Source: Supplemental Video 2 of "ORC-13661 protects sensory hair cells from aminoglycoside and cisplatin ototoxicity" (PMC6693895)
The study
The authors test whether ORC-13661, a candidate drug, changes the damage that aminoglycoside antibiotics and cisplatin do to sensory hair cells, using zebrafish larvae, mouse cochlear cultures and rats, and look for how it might act.

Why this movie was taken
It is the drug-cotreated half of a pair; the other movie shows the labelled antibiotic alone. A lateral line neuromast of a living brn3c:gfp zebrafish larva (5–7 days after fertilization) is filmed in 200 µM neomycin-Texas Red with 8.33 µM ORC-13661, added together. Green is membrane-targeted GFP in the hair cells; red is the fluorescently tagged antibiotic. Single panel, spinning disk microscope, room temperature, one image every 30 s for about 50 min. The first frame has no clock; the last reads 51:00, apparently min:s (the related figure counts minutes from adding neomycin-Texas Red). Scale bar 1 µm.

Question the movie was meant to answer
With ORC-13661 present, where does the labelled neomycin go over time, and what happens to the hair cells?

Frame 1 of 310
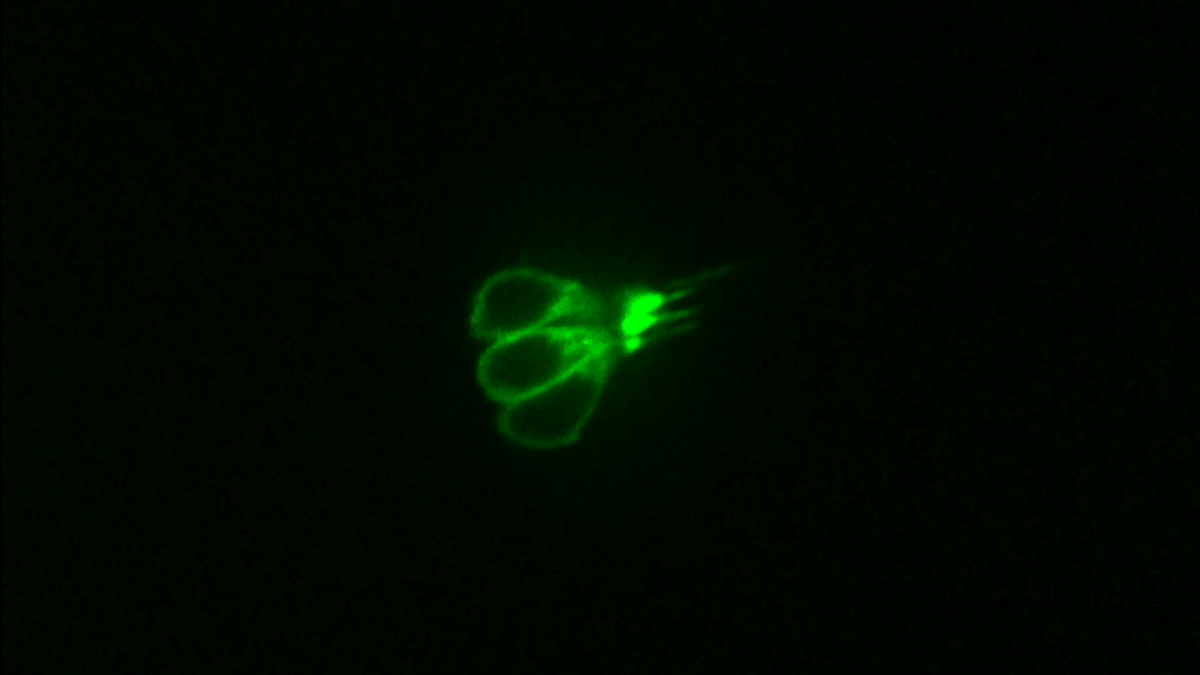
A lateral line neuromast senses water flow through a small cluster of hair cells, and the membrane-targeted GFP outlines three of them here in side view. Each cell has a broad, rounded base and narrows to an apical neck. The intensely labelled structures beyond the necks are the hair bundles, where membrane is densely packed in stereocilia, and the fine processes extending outward are probably kinocilia, which normally reach into the gelatinous cupula. The dark basal interiors are probably mostly nucleus, while the GFP in the necks suggests internal membranes. Supporting cells and nerve fibres are also present in a neuromast but carry no label.

When flow deflects a bundle, tip links open mechanotransduction channels and cations enter. In other work, neomycin enters mainly through these same channels, then builds up in the cytoplasm and lysosomes and can kill the cell. Neomycin-Texas Red can therefore show whether ORC-13661 limits entry, changes the drug's handling inside, or leaves uptake intact but blocks killing.

At this point the cells look intact, with continuous membranes, smooth contours and bundles still attached. No Texas Red is detectable in the cells or the surrounding water, so this is probably a baseline before the labelled drug arrives.

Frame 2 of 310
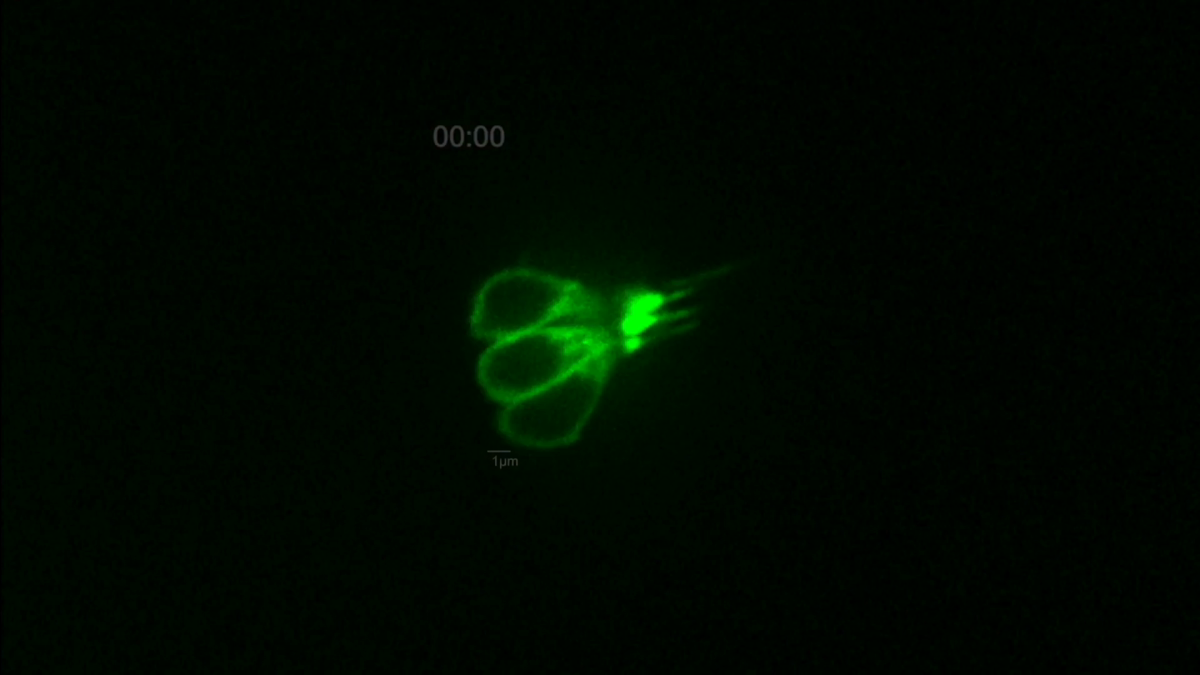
The hair cells have not visibly changed. All three keep continuous membranes, rounded bases and attached bundles, and neither the cells nor the surrounding water shows detectable Texas Red. The clock now reads 00:00, which in the related figure's convention would be the moment neomycin-Texas Red is added, so this is the starting state for judging uptake and damage.

The lack of signal does not yet say anything about ORC-13661. The labelled drug has probably not reached the neuromast, since 200 µM in the bath would be expected to raise the signal outside the cells, although faint fluorescence could fall below the display threshold. An effect on entry can only be judged once the drug is visible around the bundles and the cell interiors can be compared with it.

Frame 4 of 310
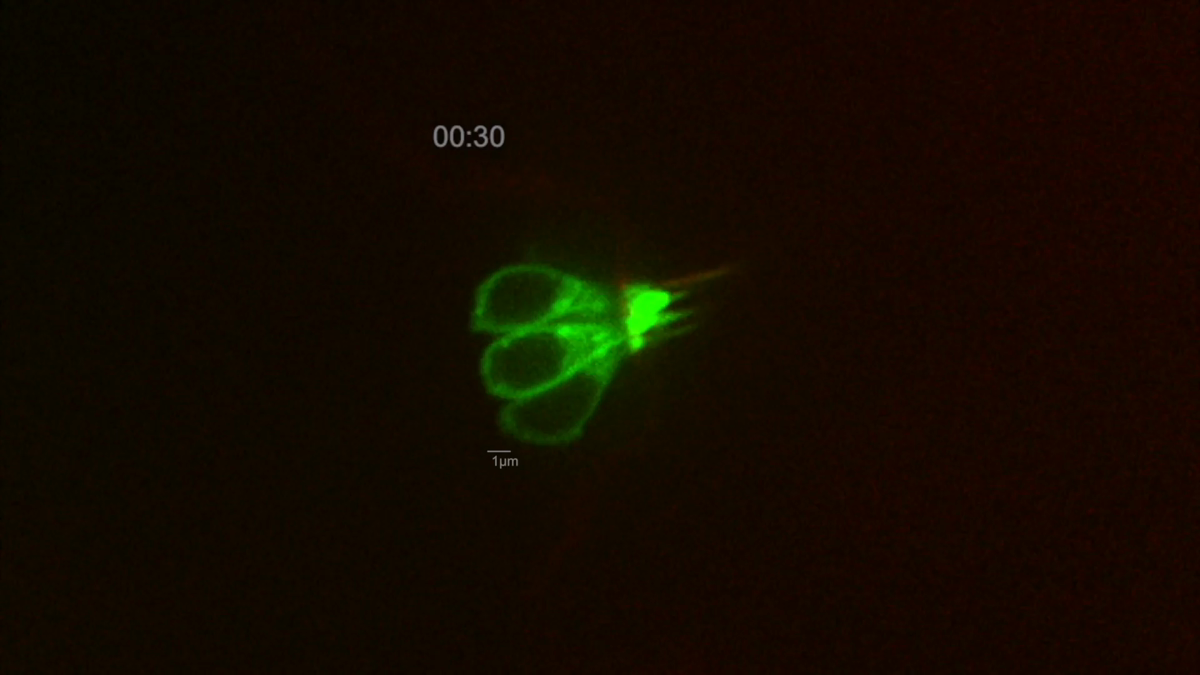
Neomycin-Texas Red has now reached the neuromast and is meeting the hair cells from their apical, water-facing side. By 00:30 a weak signal has risen in the bath, stronger beyond the bundles than on the side of the cell bodies. A faint line curving away from the bundle base is probably drug along the skin surface, which would separate bath from tissue. Texas Red also marks the longest apical process, probably a kinocilium, and a small area at the bundle base. Neomycin is polycationic, so it may be binding negatively charged membrane lipids or surface sugars there, but this is not evidence of entry.

The hair cell bodies show no clear Texas Red above the faint background and keep their continuous membranes; their slight changes in outline probably reflect a small shift in focus. Thirty seconds is too early to credit ORC-13661 with blocking uptake, but the bundles are now exposed, so the comparison between outside and inside can begin.

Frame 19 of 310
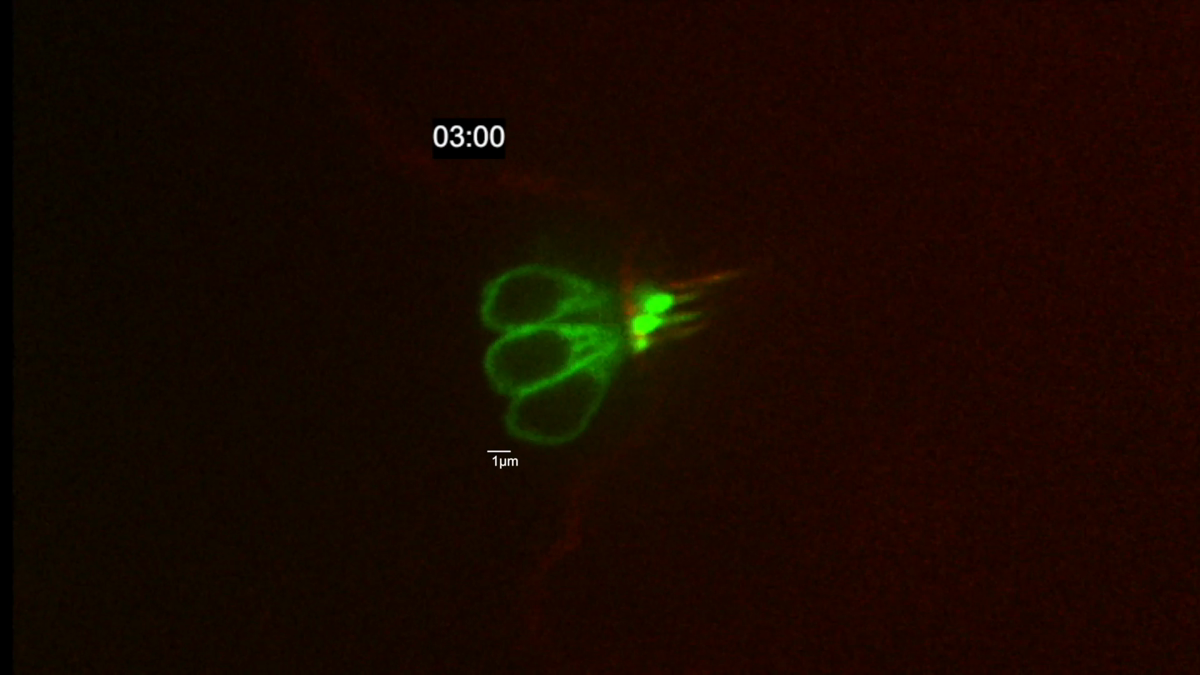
Neomycin-Texas Red is building up on the neuromast's outer surfaces, but the hair cell bodies show no clear accumulation. By 03:00 the bath signal has risen further on the apical side. The drug traces a line running away from the neuromast on both sides and meeting it at the bundle bases, which strengthens the earlier reading that this is the skin surface. Texas Red also marks the apical surface beside the bundles and the longest probable kinocilium, with weaker signal on shorter processes. Most of this pattern was present by 01:00 and has changed little since, as expected if the polycationic drug quickly binds exposed negative charges.

The bundles are therefore bathed in drug while the cytoplasm stays dark. In other work, untreated hair cells take up labelled neomycin within minutes, so this would fit ORC-13661 slowing entry through the transduction channels, but weak early uptake could still be below detection. The cells keep continuous membranes and rounded bases; the bundle's separation into distinct spots comes and goes, so it probably reflects focus rather than damage.

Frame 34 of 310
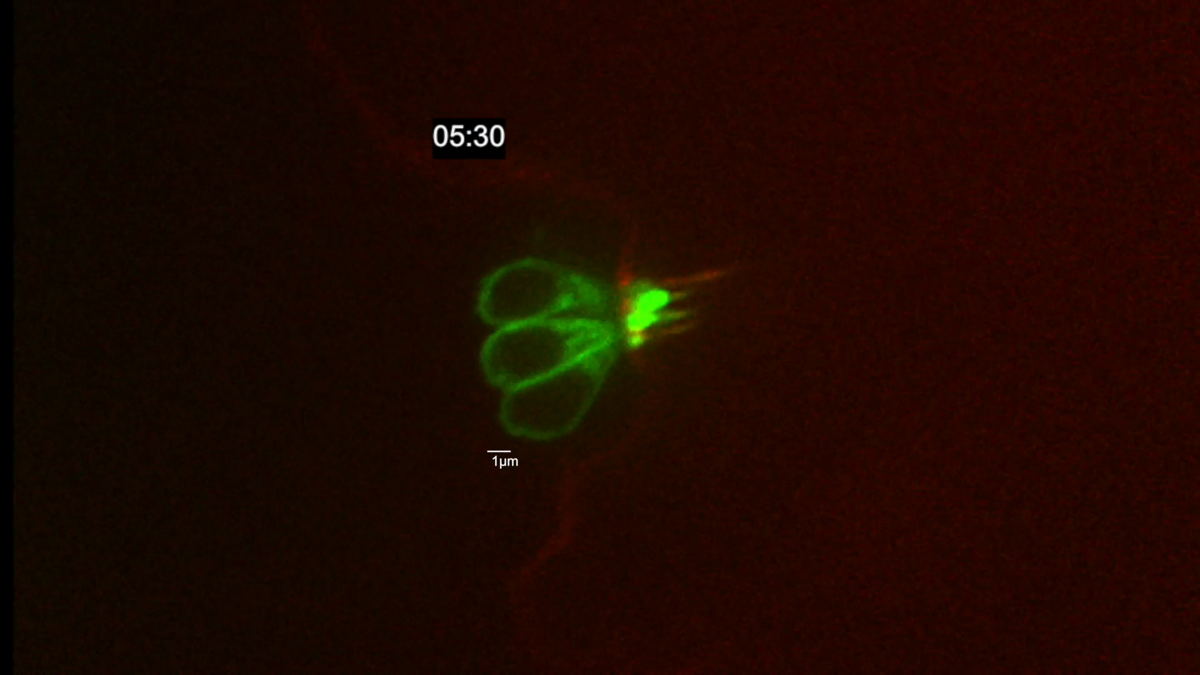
The hair cells still show no clear neomycin uptake at 05:30, although the drug around them is still increasing. Texas Red in the bath has risen by roughly a quarter since 03:00 and traces the skin surface a little more clearly. It remains on the apical surface, the bundles and the probable kinocilia, where it rises about in step with the bath, as expected for a surface signal that follows the outside concentration; focus changes add frame-to-frame variation.

The necks are the place to watch, because drug entering through the bundles should reach this cytoplasm before the rest of the cell. Their membranes show no distinct Texas Red spots and no shift toward a mixed signal, though bright GFP could hide a weak one. With more drug outside and little inside, slow delivery becomes a less likely explanation, and restricted entry, possibly through partial block of the transduction channels by ORC-13661, fits better. The untreated movie is needed to confirm that.

The bundles stay attached, and the cell bodies keep smooth, continuous membranes without swelling or blebbing, so there is no visible damage yet.

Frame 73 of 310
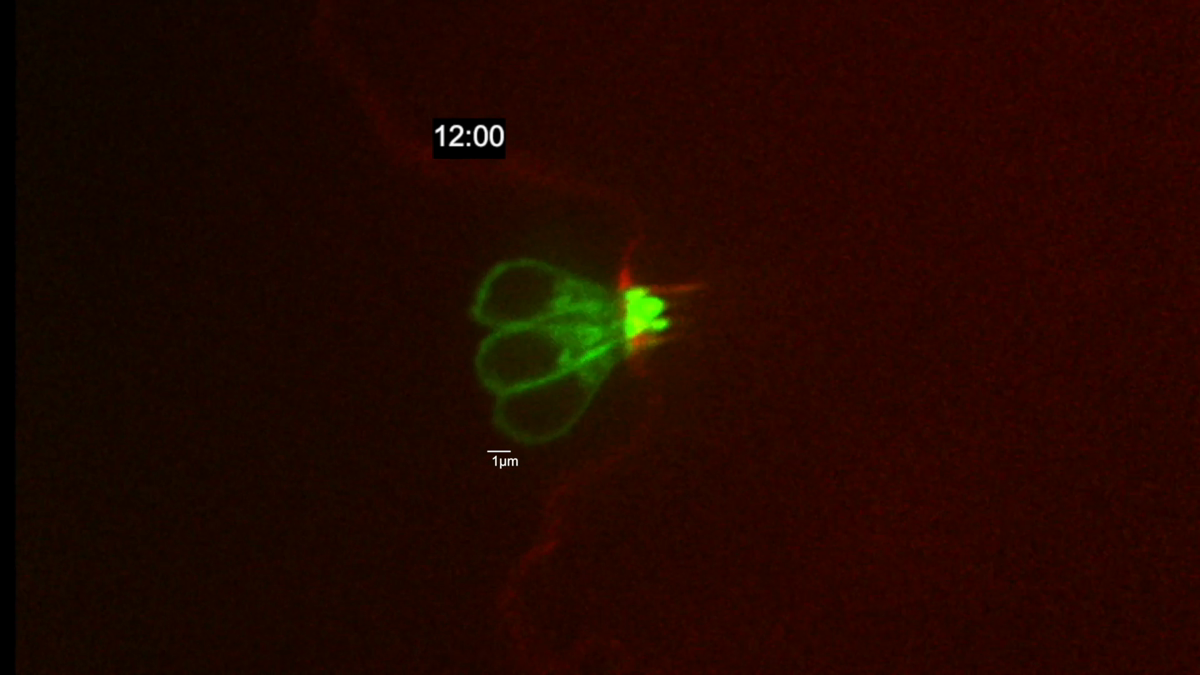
After twelve minutes of exposure the hair bundles have gathered clearly more neomycin, while the cell bodies behind them still hold no clear load. Since 05:30 the bath has gained only about a tenth, but the Texas Red that the bundles carry above the bath has nearly doubled. The polycationic drug is therefore still binding there, or lodging in the bundles, after delivery has slowed. The skin surface also gains slightly, and the apical surface beside the bundles and the probable kinocilia stay labelled.

The nuclear regions match the surrounding tissue. The necks are brighter than it by only about a tenth, which could be haze from the labelled apical surface or very faint uptake, and no bright spots suggest drug gathering in lysosomes. Because the cell bodies stay dark while the bundles load up with drug, restricted entry is a stronger reading, and ORC-13661 acting only after uptake a weaker one. Poorly active transduction channels in these particular cells could look the same.

All three cells keep continuous membranes, rounded bases and attached bundles. The changing GFP texture in the necks comes and goes, so it does not indicate damage.

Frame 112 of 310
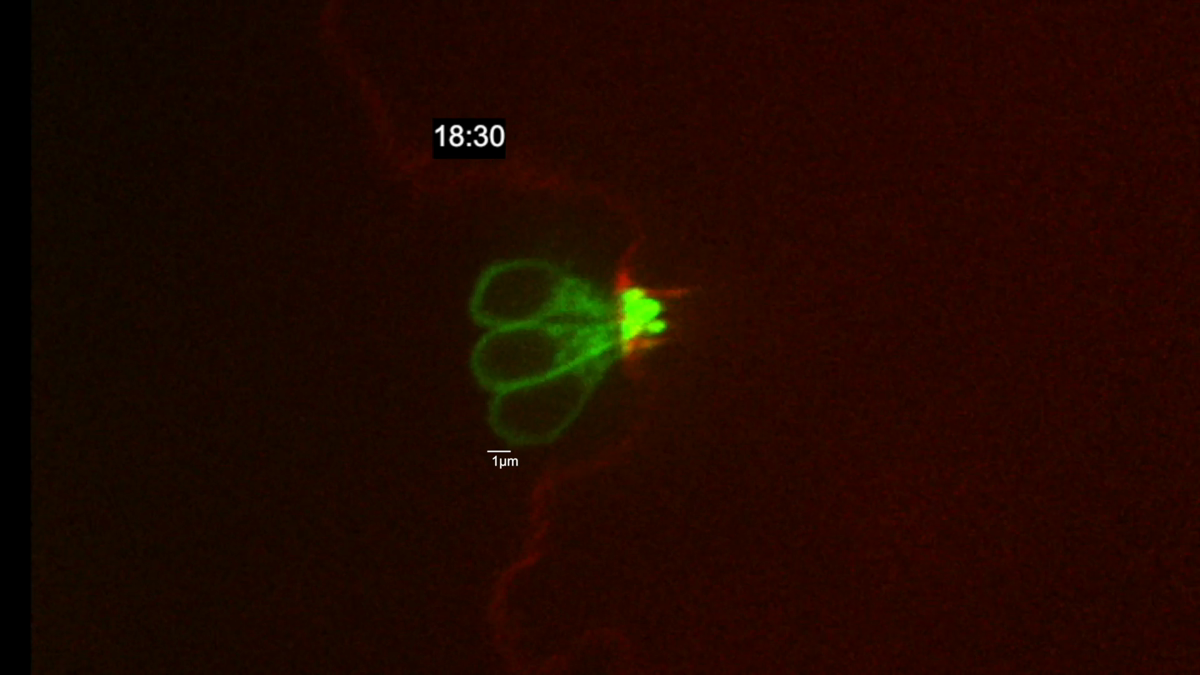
The hair cells keep neomycin out to the limit of detection for another six and a half minutes, and their surroundings change little. Texas Red in the bath has levelled off between 12:00 and 18:30, and the skin and the bundles gain only a few percent, so binding to the readily available surface sites has slowed.

The longest probable kinocilium keeps losing visible length and lies flatter than in the first minutes, a gradual trend rather than a flicker. The neighbouring processes shorten with it, so a slow turn of the tissue out of the optical plane is more likely than trimming of one cilium, though a deflected bundle or cupula could contribute.

The nuclear regions remain dark, the necks are still only slightly brighter than nearby tissue, and no spots suggest lysosomal loading. Even slow entry could have become visible by now if the drug were retained and concentrated inside, so any uptake is probably very small. This fits ORC-13661 holding back flow through the transduction channels, although the channels' activity is not measured here.

The membranes remain continuous, without swelling or blebbing, and the bundles stay attached. With so little drug visible inside, this survival does not test whether ORC-13661 also protects against neomycin that has already entered.

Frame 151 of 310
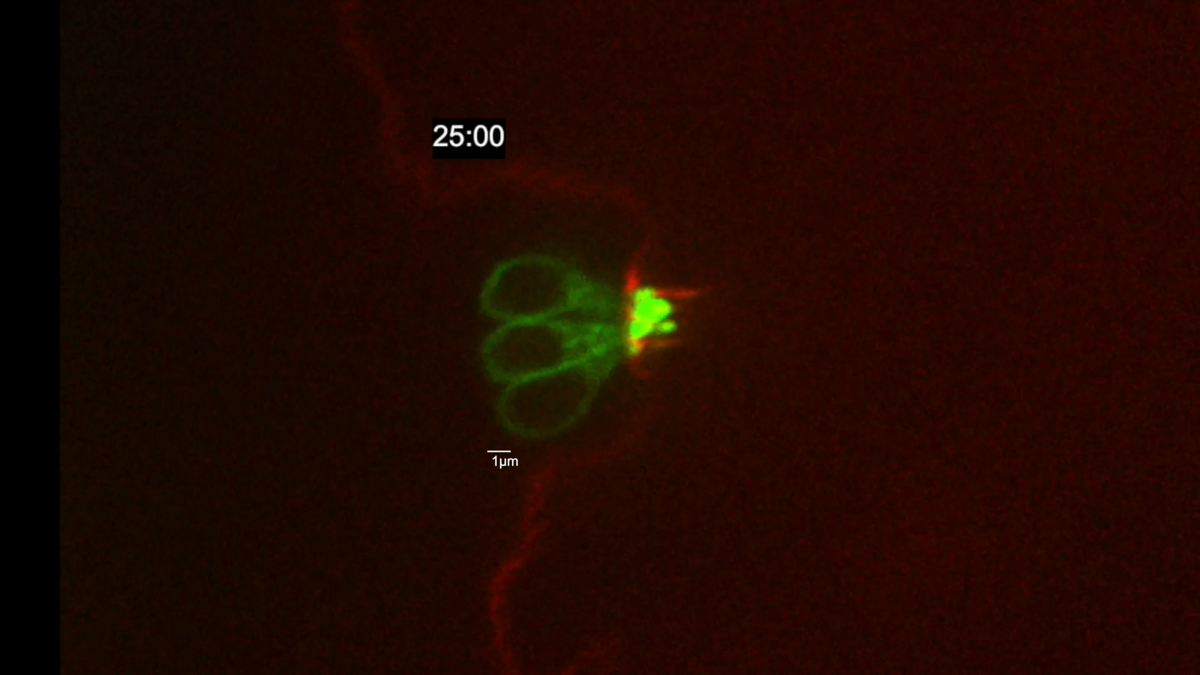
The outer surfaces of the neuromast are still gaining neomycin at 25:00, while the hair cells neither visibly load it nor lose their structure. Since 18:30 the bath has held steady, yet Texas Red has risen by about a quarter along the skin and by nearly a fifth at the bundles. Surface binding is therefore slower than the arrival of drug and has not reached its limit. The nuclear regions stay at the level of nearby tissue, the necks are only slightly brighter, and no lysosome-like spots appear. The overlap of drug and membrane GFP grows at the bundles without spreading into the necks, so it fits drug bound or held at the bundle better than entry into the cell body.

In other work, labelled neomycin is inside zebrafish hair cells after 5 minutes, and most cells die within an hour of neomycin exposure [PMC11602426], so a mere delay of a few minutes by ORC-13661 is becoming unlikely. Sustained restriction of entry through the transduction channels remains the best guess. The slightly dimmer GFP in the cell bodies probably reflects focus or bleaching, because the membranes remain continuous, without blebs, and the bundles stay attached.

The longest probable kinocilium now lies nearly straight out from the bundles and shows much less of its length than at the start. The bundles have also shifted slightly relative to the cell bases, which supports a slow tilt of the tissue.

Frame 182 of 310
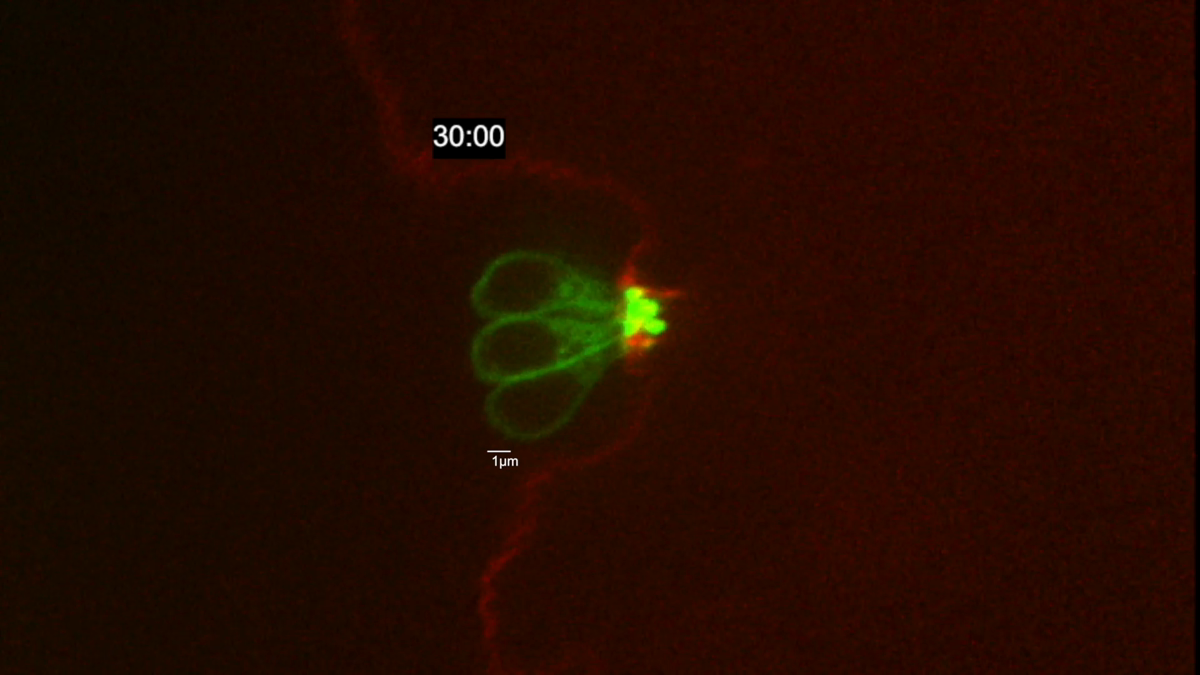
The hair cells hold the same state through 30:00, with drug on their outer surfaces and none clearly inside. The nuclear regions stay as dark in Texas Red as the tissue around them, and the necks are brighter by only about a tenth, which haze from the heavily labelled apical surface could explain. The GFP texture in the necks still varies without any drug-filled spots joining it. The mixed drug and GFP signal at the bundle bases shifts with focus but does not spread inward.

The tissue between the hair cells and the drug-lined skin, probably supporting cells, is also dark. The epithelium therefore seems to remain sealed, probably by tight junctions, leaving the exposed apical surface and bundles as the main place where drug could enter. This keeps attention on the transduction channels as the likely step ORC-13661 restricts, although slow apical endocytosis below detection cannot be excluded.

All three cells keep continuous membranes and attached bundles, with no swelling, blebbing or loss.

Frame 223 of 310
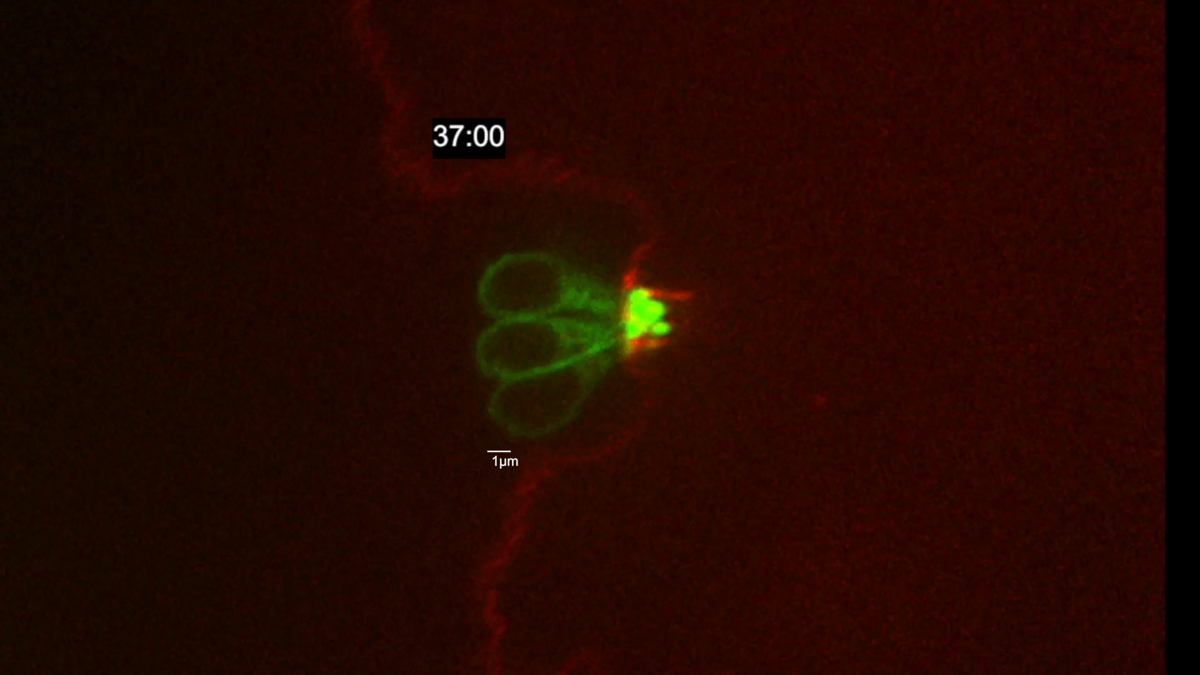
The hair cells have not visibly changed by 37:00. Their nuclear regions remain as dark in Texas Red as the neighbouring unlabelled tissue, the necks are only slightly brighter, and there are no lysosome-like spots. Neomycin stays on the skin, the apical surface and the probable kinocilia, and both the skin and the bundles have gained a little more since 30:00. The crisper drug signal beside the bundles and along the longest process may combine this slow gain with focus.

Drug has now coated these exposed surfaces for more than half an hour without visible injury, so surface binding alone does not appear enough to kill the cells over this time. That fits a toxic action that depends on entry, which ORC-13661 is probably still restricting. The bundles look intact, but their tip links are too small to resolve, so lost tip links could also leave the transduction channels inactive.

GFP in the cell bodies is a little dimmer, probably from bleaching or focus, as all three outlines persist without swelling or blebbing.

